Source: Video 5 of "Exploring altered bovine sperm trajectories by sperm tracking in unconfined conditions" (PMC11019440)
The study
The authors film frozen-thawed sperm from one bull in glass capillaries 200 µm deep, track the heads with their own MATLAB routine, and compare untreated sperm with sperm given a low dose of the pesticide cypermethrin (an inhibitor of the phosphatase PP2B) at 10, 30 and 60 min.

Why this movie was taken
It is the cypermethrin (0.1 nM) sample at 30 min. The captions of Movies 4 and 5 both say 30 min; by file order this one is taken as 30 min. Brightfield, 20X objective, one panel, no fluorescent marker. Coloured lines are computed head tracks, classed by curvilinear velocity: blue slow (25-80 µm/s), green medium (80-150), magenta rapid (above 150). The same tracks are drawn on the first and last frames, so they are not growing trails; they appear to come from the longer 10 s recording. Filmed at 100 frames per second; this is a 1 s cut (100 frames). No clock or scale bar.

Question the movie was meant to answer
How do sperm swim after 30 min with cypermethrin, in speed, straightness and path shape?

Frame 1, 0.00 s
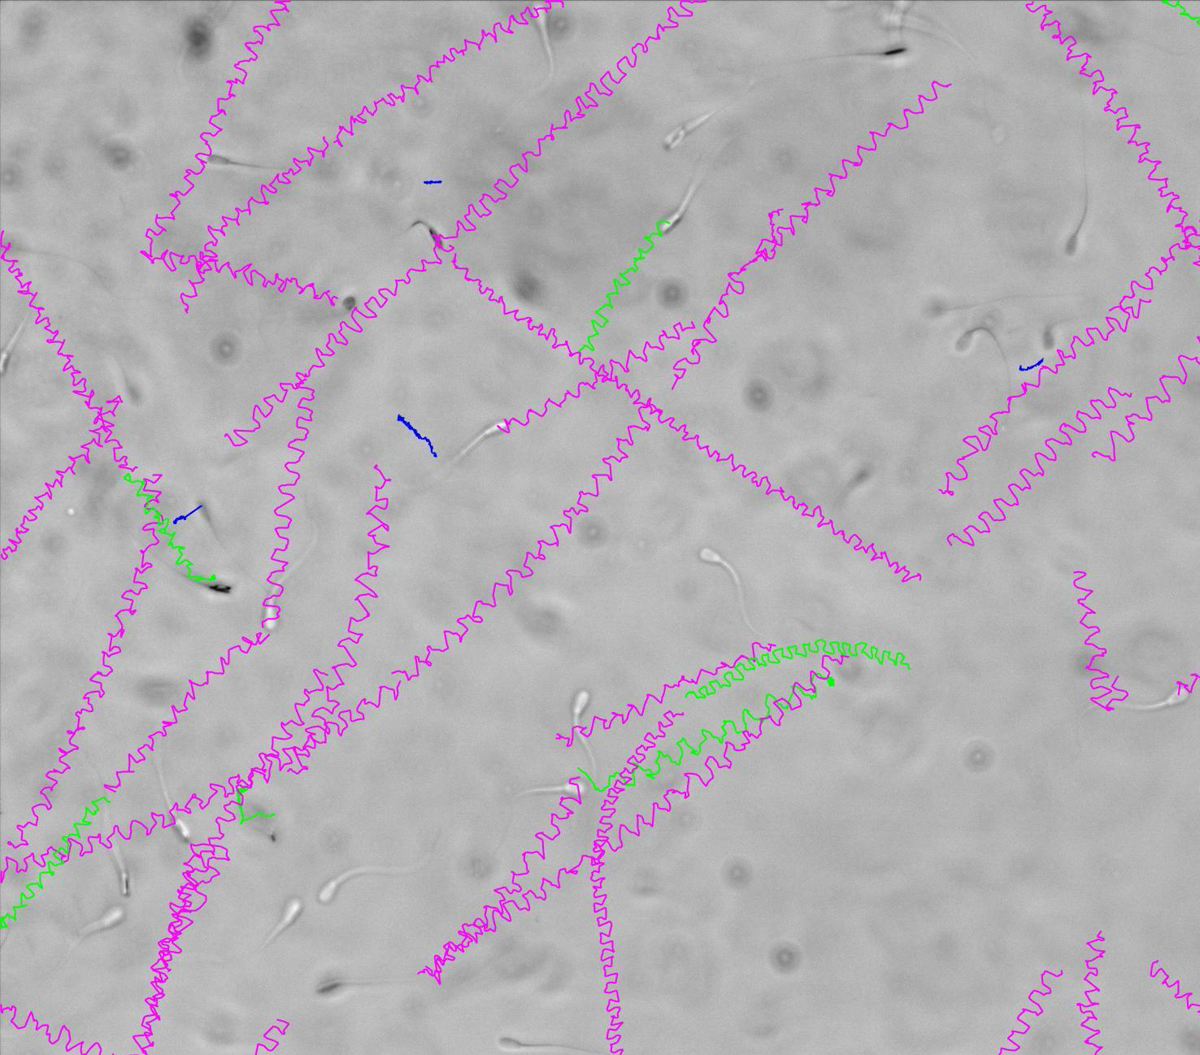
These are frozen-thawed bull sperm, each with a flat, paddle-shaped head carrying the DNA and a long flagellum that drives it. In the flagellum, ATP-powered dyneins slide microtubule doublets to make bending waves, and calcium adjusts how symmetric those waves are. PP2B (calcineurin) is a calcium-dependent phosphatase; mouse sperm without it have a stiff midpiece and swim poorly (PMC8536318). Cypermethrin at 0.1 nM is meant to inhibit it. However, these same frames are also issued as Movie 2, captioned as untreated sperm at 30 min, so which sample the cells belong to is uncertain.

A single frame cannot show motion, but the computed tracks summarise it: most fall in the rapid class, with a few medium and slow ones, although several sperm in mid-field have no track. The tracked heads follow long, mostly straight or gently curved routes with a regular fine zigzag, as expected when each flagellar beat swings the head sideways against net forward travel. This looks like progressive swimming rather than the wide, erratic thrashing of hyperactivation. Some flagella are nearly straight and others strongly bent, while heads appear broad or narrow and dark, probably face-on and edge-on views of cells that can roll freely in the 200 µm depth. Blurred cells lie at other depths. The few short, slow tracks may be weakened or drifting sperm, perhaps from freeze-thaw damage.

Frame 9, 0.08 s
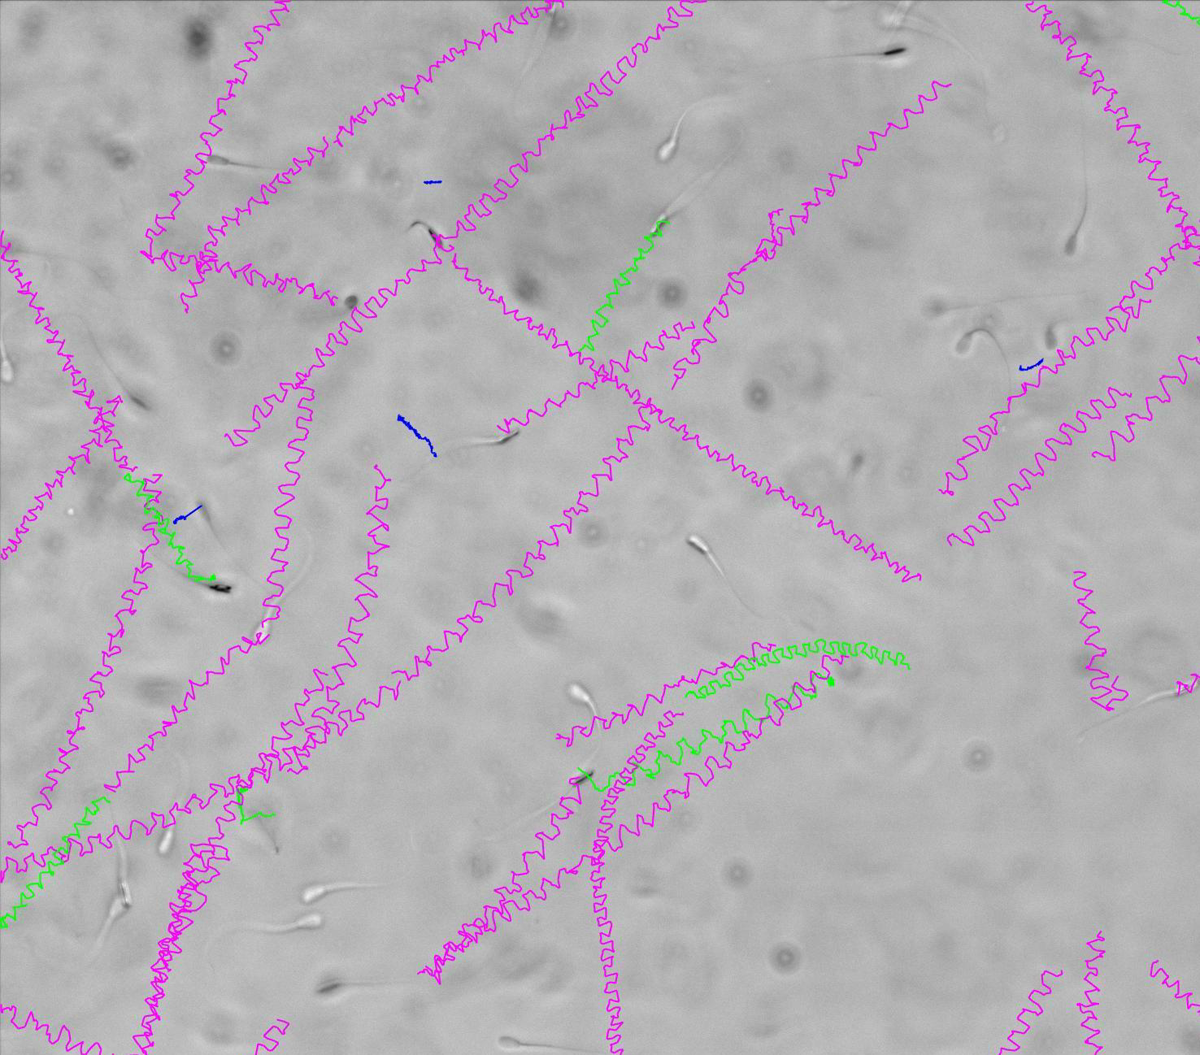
The motile sperm swim forward while their heads turn about their long axis. The sperm in mid-field goes from a broad, bright head to a narrow, dark one, back to broad, and to narrow again within 80 ms, while its tail bends, straightens and bends again as the head advances. This supports the earlier guess that broad and narrow heads are face-on and edge-on views of one cell, though a rocking head would look similar and focus adds to the contrast. Rolling probably comes from a slightly three-dimensional, dynein-driven beat. Averaging any left-right bias over each turn would help keep paths straight, as shown for bovine sperm in other work (PMC8387022).

A neighbour's head swings from one side to the other, the yaw behind the zigzag tracks. In the lower left, two sperm approach from opposite directions until their heads lie side by side, and farther left a second pair begins to cross.

Several sperm stay in place with unchanged tails, so a stationary fraction coexists with the rapid swimmers. Freeze-thaw damage could explain it; a cypermethrin effect cannot be judged here.

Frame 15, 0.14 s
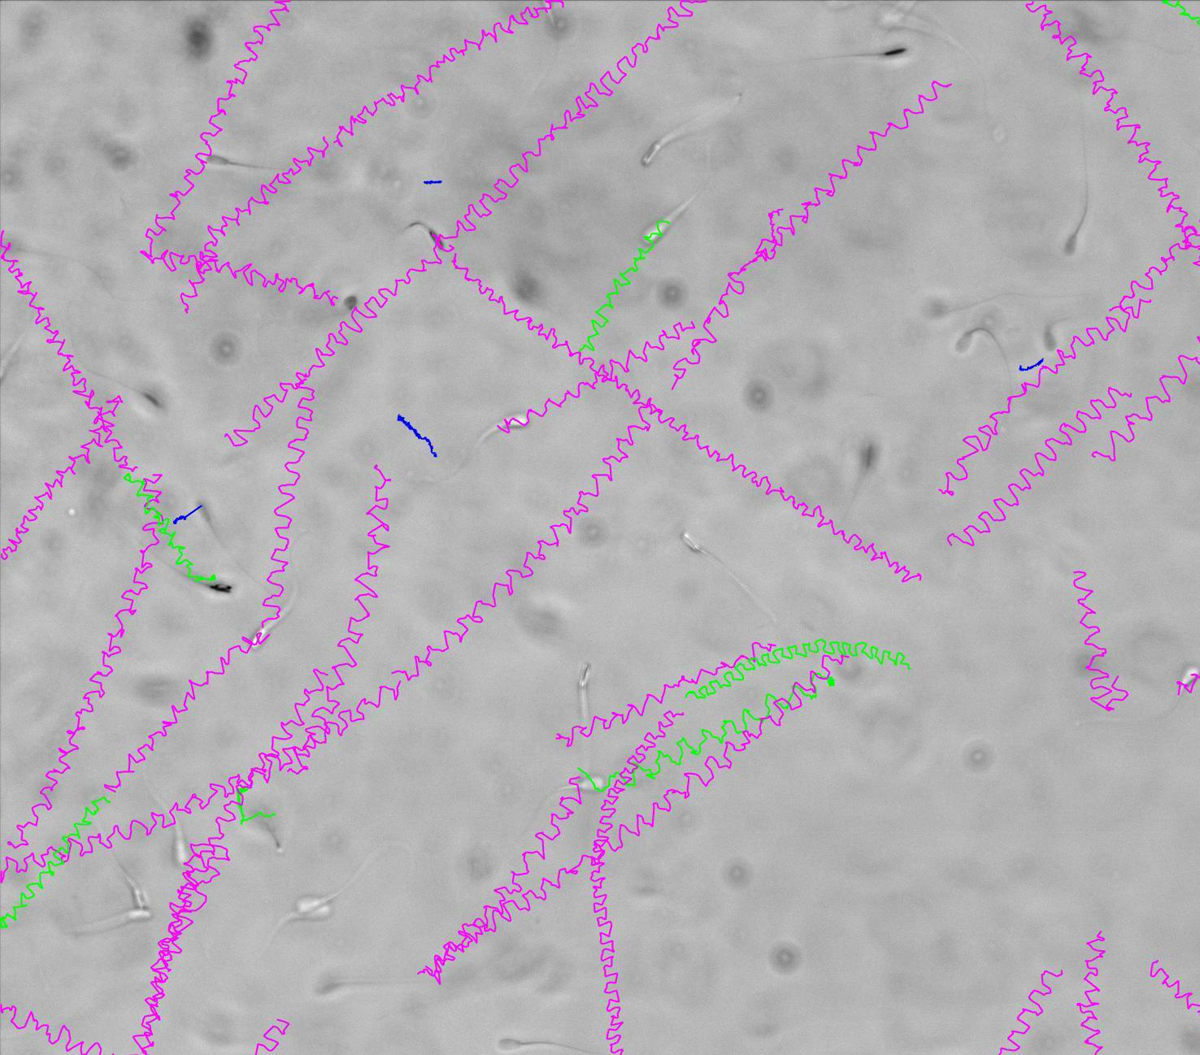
The swimming sperm keep beating and turning, and each gains ground unevenly within its own head-swing cycle. The mid-field sperm shows a narrow, dark head at about 0.09 s, a broad, bright one around 0.11 s and a narrow one again at 0.13 s, while its tail bows and straightens. If it is rolling, edge-on views 40-50 ms apart imply a full turn in roughly 80-100 ms, though rocking still fits. Its head advances only about a quarter of its length, probably because this brief interval catches mostly sideways swing, not because thrust is lacking. The sperm below it advances about three-quarters of a head length as its head goes from broad to narrow.

Another head flashes sharp and dark, then blurs with little movement in the plane, probably by tilting or swimming in depth.

The oppositely directed pair in the lower left now overlaps, so contact is possible, as is overlap at different depths.

Most stationary cells look the same, but one near the bottom turns its head from dark and edge-on to pale over about 50 ms without leaving its place, so it may be held rather than dead.

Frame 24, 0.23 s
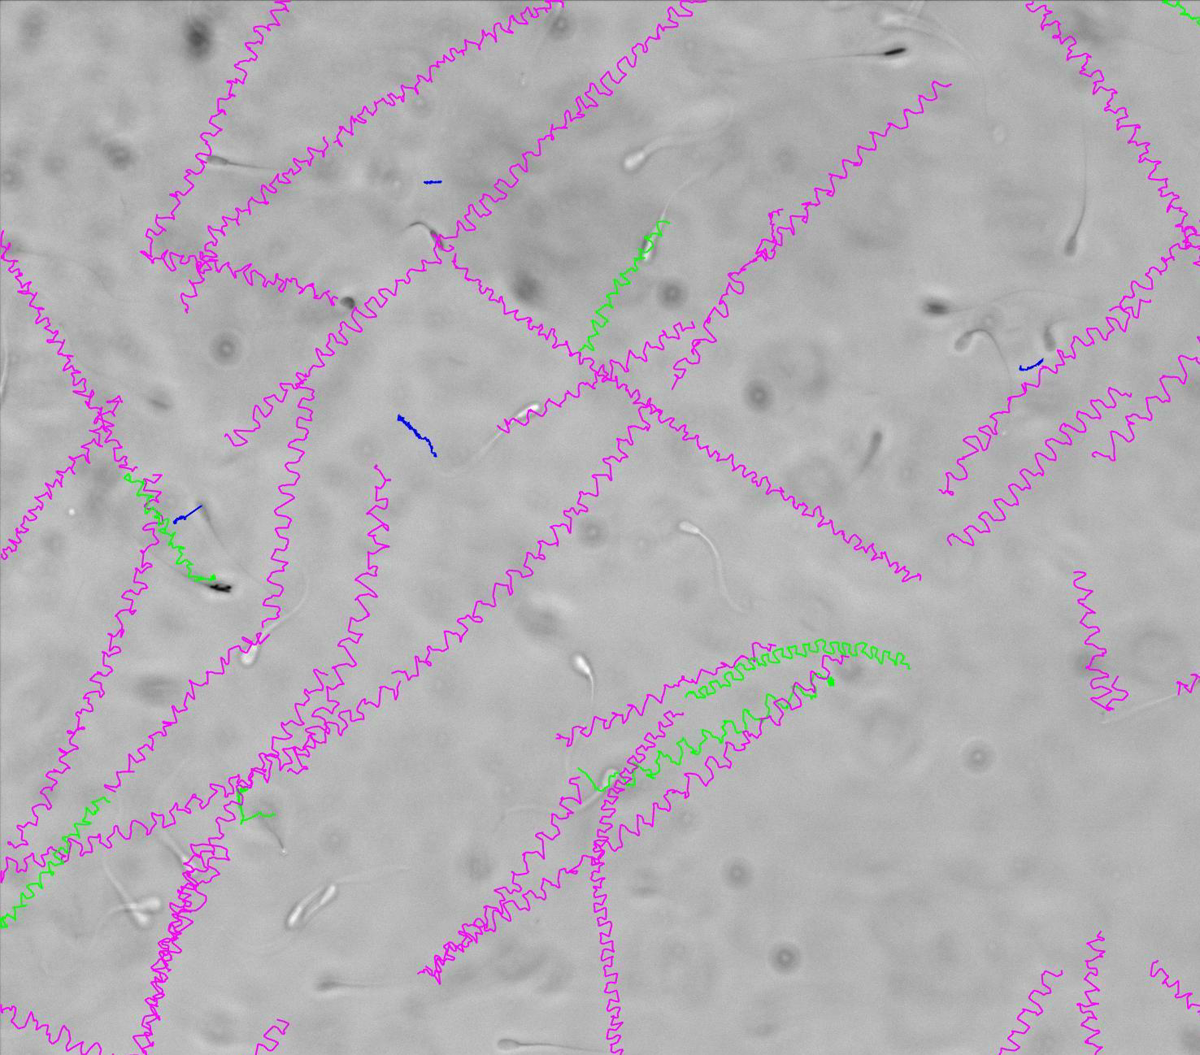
The motile sperm keep beating, but much of each beat turns the head instead of carrying it forward. The sperm nearest the top of the motile group swings its head through a wide angle, from steep to almost level and partly back, while gaining less than a head length, as the sideways force of the bending flagellum would produce. Others gain ground: one swims out past the right edge, leaving only its tail in view.

The mid-field sperm is narrow near 0.14 s, broad near 0.18, narrow around 0.20-0.22 and broad again at 0.23. With narrow views now about 60 ms apart, this cycle is slower than before; rolling may be uneven, as described in other bovine work (PMC8387022), or mixed with rocking. An out-of-focus head again flashes sharp and dark, which favours repeated turning over a simple swim through focus.

The overlapping lower-left pair now pivots together, making contact more likely, perhaps through sticky heads.

Among the stationary sperm on the right, one bends its flagellum slowly: a shallow bend grows along it by 0.21 s and the head then darkens, while two hooked neighbours stay still. That points to a weak active beat rather than fluid flow.

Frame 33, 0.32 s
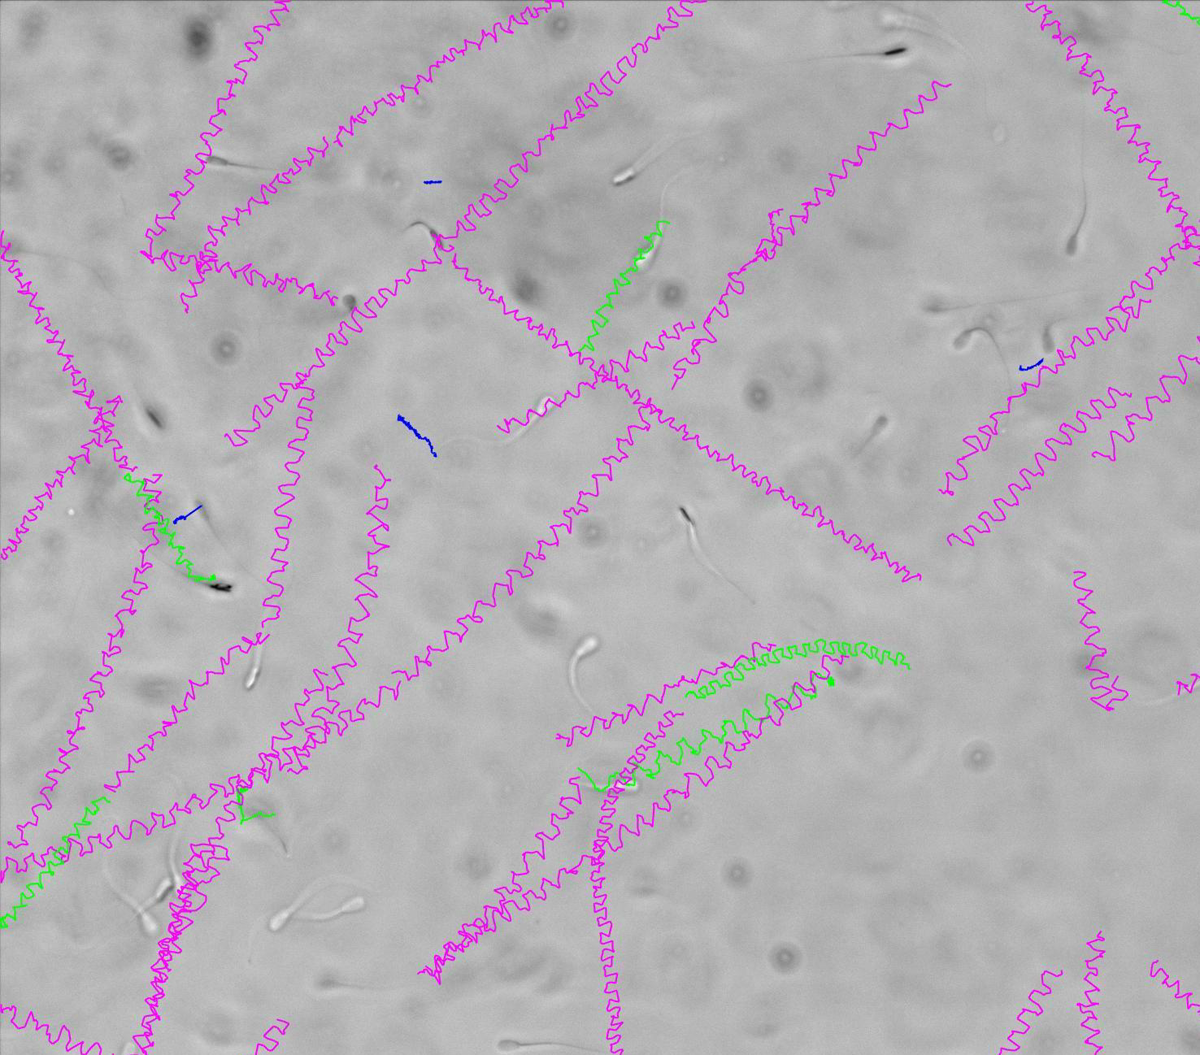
The motile sperm keep turning a rapid beat into modest net progress. The uppermost of the motile group swings its head from steep to nearly level and back, yet gains only about four-fifths of a head length in 90 ms; the left-hand swimmer gains about the same. With bull sperm heads about 9.2 µm long (PMC9832681), that is roughly 75-80 µm/s of net travel, so much of their motion is side to side.

Both sperm go broad, narrow (near 0.26 s), broad and narrow again (0.32 s). The mid-field sperm repeats a similar cycle and advances about two-thirds of a head length. Narrow views about 60 ms apart fit rolling or rocking. A blurred cell at far left flashes dark at 0.28 and 0.32 s, again favouring repeated turning.

The paired heads in the lower left have now moved apart, weakening the sticky-head idea and favouring a passing encounter, though tails may still touch. The stationary sperm on the right that was bending slowly now lies nearly straight and its head pales; the hooked cells beside it remain unchanged.

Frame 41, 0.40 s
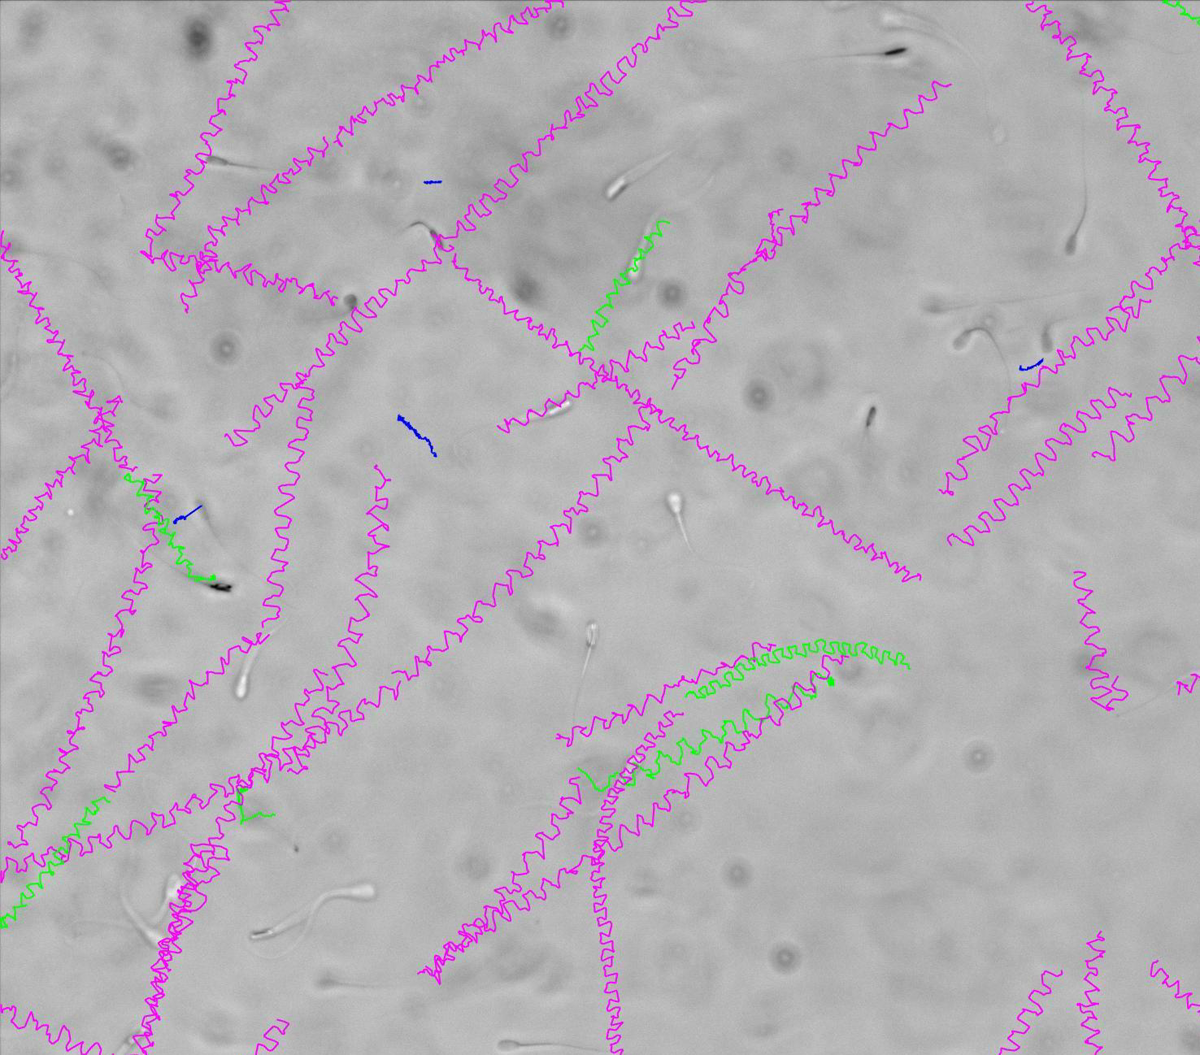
Each motile sperm beats and turns at its own rate. The mid-field sperm goes narrow, broad, narrow near 0.36-0.37 s and broad again, while the sperm below it keeps a broad head until about 0.37 s, then turns narrow as it advances. That lower cell's tail goes from strongly bowed to nearly straight while its head stays broad, so bending and head turning are not locked together here; rolling is probably uneven, perhaps mixed with rocking. Near the lower left, another sperm swings its head through a wide angle while its tail changes curvature, so much of that beat also goes into yaw.

Several swimmers gain about half to three-quarters of a head length in 80 ms, or roughly 60-80 µm/s, close to the previous interval's pace.

The blurred far-left cell fades without another clear dark flash, perhaps by moving out of focus. The stationary sperm remain unchanged.

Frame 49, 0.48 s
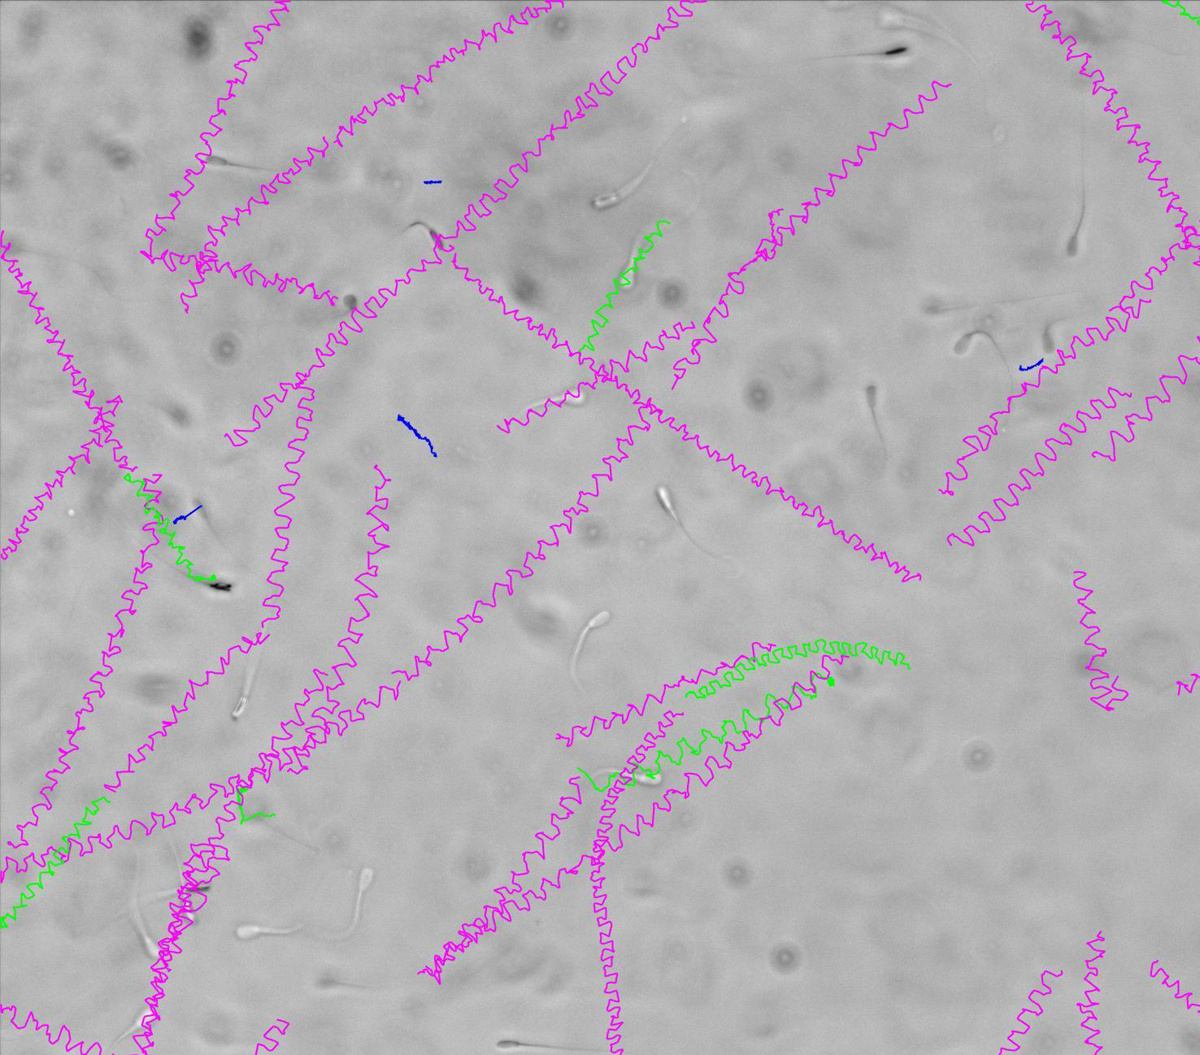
Each flagellum is bending first to one side and then to the other, and the head swings in response. The sperm below the mid-field one shows this most clearly: at 0.43-0.44 s its tail is bowed and its broad head tilts one way, at 0.45 s head and tail are nearly straight, the head is edge-on at 0.46 s, and by 0.48 s both tilt and bow have reversed. Dyneins on opposite sides of the axoneme, active in turn, would produce this reversal. The swing takes about 50 ms, but the edge-on view in the middle means a half-roll could also flip the apparent bend, so it cannot be read directly as half a beat. Swings to both sides fit the fairly straight tracks, and the cell gains up to half a head length.

The sperm to the right of the mid-field one gains about four-fifths of a head length, with dark, narrow views about 40 ms apart, while the mid-field sperm swings its head and still gains about half a head length.

The lower-left pair's tails have now separated too, further favouring a passing encounter over lasting adhesion. Stationary cells remain unchanged.

